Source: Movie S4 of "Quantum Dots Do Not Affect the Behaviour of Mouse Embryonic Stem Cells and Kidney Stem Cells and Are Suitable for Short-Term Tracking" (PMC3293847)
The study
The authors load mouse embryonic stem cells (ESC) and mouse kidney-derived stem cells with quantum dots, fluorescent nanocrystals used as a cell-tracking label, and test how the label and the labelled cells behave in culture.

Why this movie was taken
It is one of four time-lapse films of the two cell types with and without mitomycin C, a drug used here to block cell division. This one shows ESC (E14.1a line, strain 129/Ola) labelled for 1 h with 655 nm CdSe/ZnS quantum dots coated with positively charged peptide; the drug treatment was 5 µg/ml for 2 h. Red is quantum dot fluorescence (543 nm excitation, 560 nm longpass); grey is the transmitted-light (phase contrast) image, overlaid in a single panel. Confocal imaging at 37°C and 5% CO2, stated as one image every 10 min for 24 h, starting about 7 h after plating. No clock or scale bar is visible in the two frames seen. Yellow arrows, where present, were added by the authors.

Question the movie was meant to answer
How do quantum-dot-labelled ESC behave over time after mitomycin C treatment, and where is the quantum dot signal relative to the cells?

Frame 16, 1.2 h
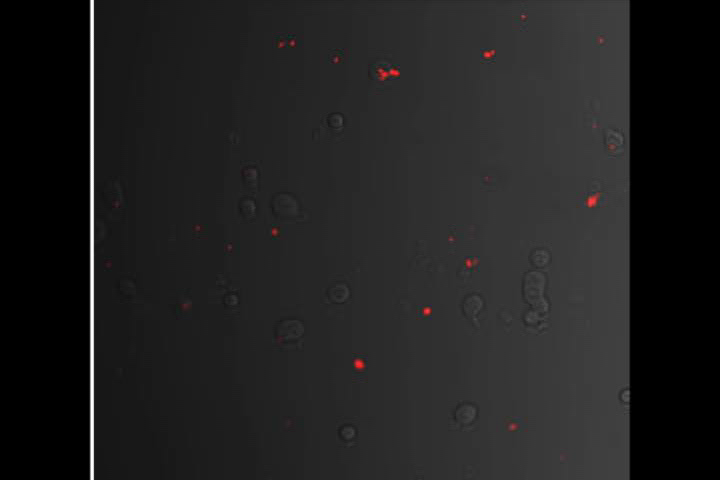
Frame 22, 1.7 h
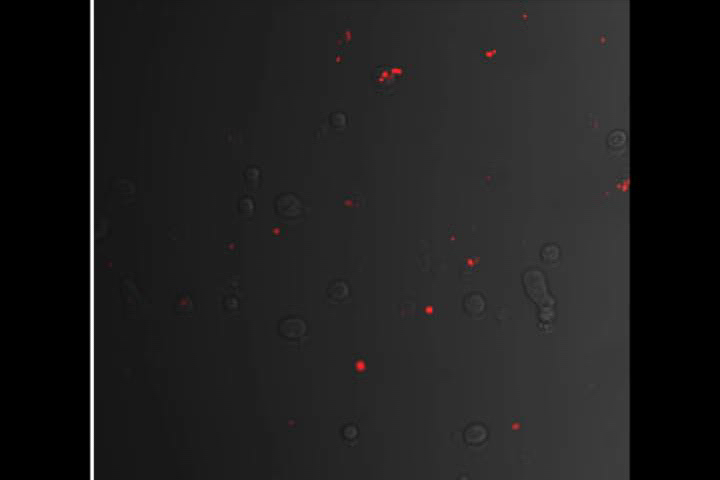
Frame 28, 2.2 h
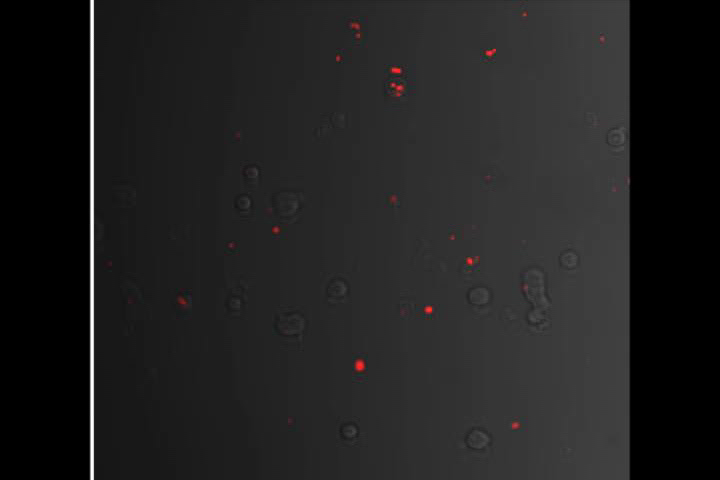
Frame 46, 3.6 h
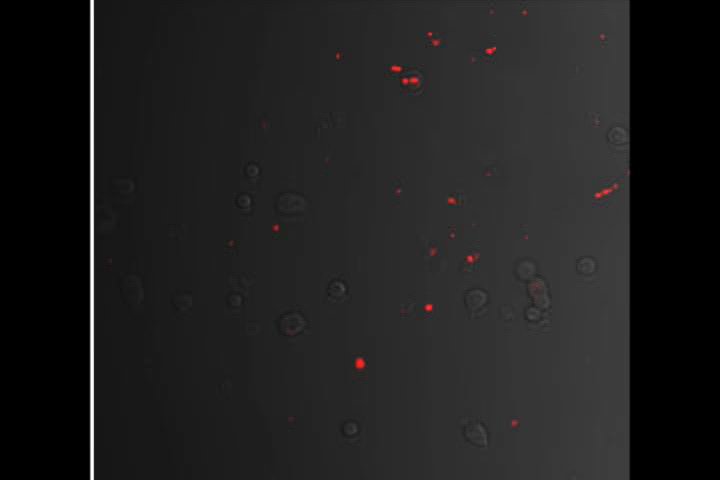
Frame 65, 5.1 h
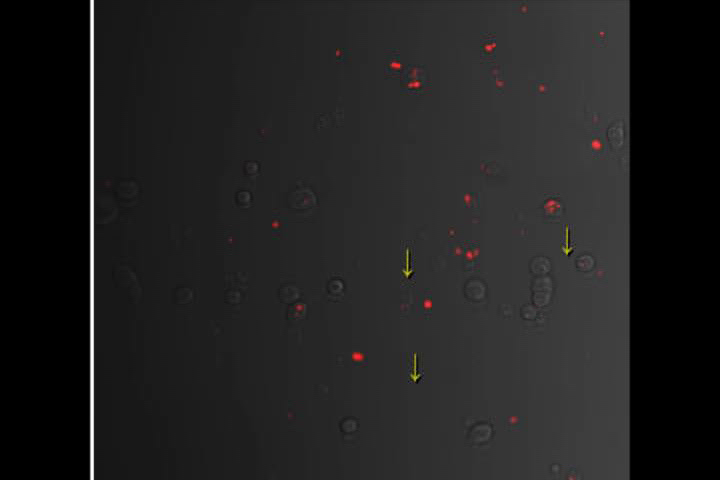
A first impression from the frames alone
One faint carrier may cross more than half the field in one direction, carrying a doublet of label. Seen: a dim pair of spots advances in the same direction in nearly every panel from 1.2 to 7.5 h. It passes fixed aggregates without stopping or visibly collecting them, and a faint outline sometimes lies beside it. The notes treat these as separate episodes (a paired aggregate, a dim spot with a trace, a brightening spot); they may be one object. Known: ESC are usually colony-bound and not persistent single migrators, while fibroblasts and differentiating cells can be. Inference: a thin, barely visible motile cell, possibly a feeder or a differentiating ESC. If so, many supposedly cell-free spots could be carried by flat cells that transmitted light misses. Passive drift is the main rival.

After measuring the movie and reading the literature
A pair of label spots crosses the dish
In one film, one pair of fluorescent label spots stayed together while crossing over half the picture, but no cell body could be shown around it, so a faint crawling cell and slow passive movement remain about equally likely.

What failed comes first: I could not show a cell around the moving spots. The movement itself is real.

One pair of quantum dot spots, in one film, crosses more than half the field. The file contains 51 distinct images, each held for about six frames, so the episode is 13 images long. Both spots are resolved in 12. The pair moves 292 px net along a 323-px path, about one cell diameter per image, without pausing, and the spots stay 7-12 px apart. A rule-based search recovers the track in 10 of 13 images; none of 2000 shuffles of image order gave as long a chain. As the pair passes a fixed aggregate, aggregate signal rises by about one spot's worth for one image and returns to its earlier level. Nothing is collected or shed there. Origin and first link remain uncertain.

The reader inferred a thin migrating cell, perhaps a feeder. There is precedent in the paper: Movie S3 has two groups of label spots that the authors mark as migrating MEF, with faint bodies. MEF also keep this label longer than ESC (PMC2876065) and migrate persistently (PMC7365915).

Several measurements speak against a carrier like those. Contrast beyond the fixed-spot maximum is found in 14 of 19 images for one S3 fibroblast but in at most 2 of 12 for the doublet; the control is imperfect because S3 is crowded and compression hides weak detail. The doublet has two spots, not many, and moves about 24 px per image against medians of 5 and 7 px. It changes orientation freely, and its spots alternate in sharpness, as a small tumbling body might. Other movers near the top of the field also tend rightward, 25 to 10, without such bias elsewhere at the same lag, 39 to 42. A round cell nearby moves quickly right and stops. Local flow is therefore a serious rival. A single current over the whole field is less likely, since a chain at the right moves left meanwhile and later reverses. Stage drift is far too small.

I put crawling cell at 48%, passive local movement at 45% and false linking at 4%. Cell identity and cause are untested; original uncompressed images with membrane and fibroblast markers are needed. Figures 1, 2, 4, 5, 8 and S1 do not show this movement, and the S4 legend does not mention it. What is left as new is one unexplained track, and a caution that isolated label need not be either free or fixed.

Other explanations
1. Passive movement of a loose two-aggregate particle, dead-cell fragment or small rolling body (about 45%). For: free change of orientation and alternating sharpness suggest tumbling; no body; with the doublet removed, candidate displacements at y<130 go right:left 25:10 at lag 1 and 20:5 at lag 2, against 39:42 and 41:27 elsewhere and 8:7 in the top at lag 14; a visible round cell with two spots moves right 50-64 px per interval and then stops at an aggregate; many cells here are dead or dying (S4 legend), and Figure 8B shows separate label spots in dead cells, although those are DMSO-treated KSC. Against: opposite-moving chain, steady steps in focus for 12 intervals, stationary debris. These are pair counts, not independent tracks.
2. Unrelated spots joined by eye (about 4%). Against: automatic chain and 0 of 2000 shuffles.
3. Stage drift (<2%): stationary spots shift about 2 px in x and 16 px in y over the film.
ESC rather than MEF is part of the crawling-cell total and cannot be separated from it.

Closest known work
Nearest: PMC3293847 (source, opened), Movie S3: labelled migrating MEF among ESC. Same: label travels in barely visible cells. Differs: untreated, many spots per carrier, slower, a faint body detectable. What remains new is only one fast two-spot carrier in the drug-treated film, of unknown nature.
PMC2876065 (opened, passages): same 655 nm kit; MEF keep label longer than ESC. The passages read do not track moving carriers.
PMC7365915 (opened, passages): MEF migrate persistently in two states; no label carriage.
PMC4320234 (abstract opening only): live single mouse ESC on E-cadherin; not a test of this claim.
Phagokinetic-track work with quantum dots was searched for and not found in this collection.

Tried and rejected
Outline search: no body above compression at fixed spots; the S3 positive control mostly detects a MEF (14 of 19) but its background is crowded, so absence is weak-to-moderate evidence. Whole-field direction counts: ambiguous; split by region they show a top-field bias. Speed in µm/h: not given, no scale, objective or secure interval. Stage drift: rejected. Collection or shedding at the one fixed aggregate: not seen. The img 2 start proposed by automatic linking, (323,72): rejected, it is a visible round cell.

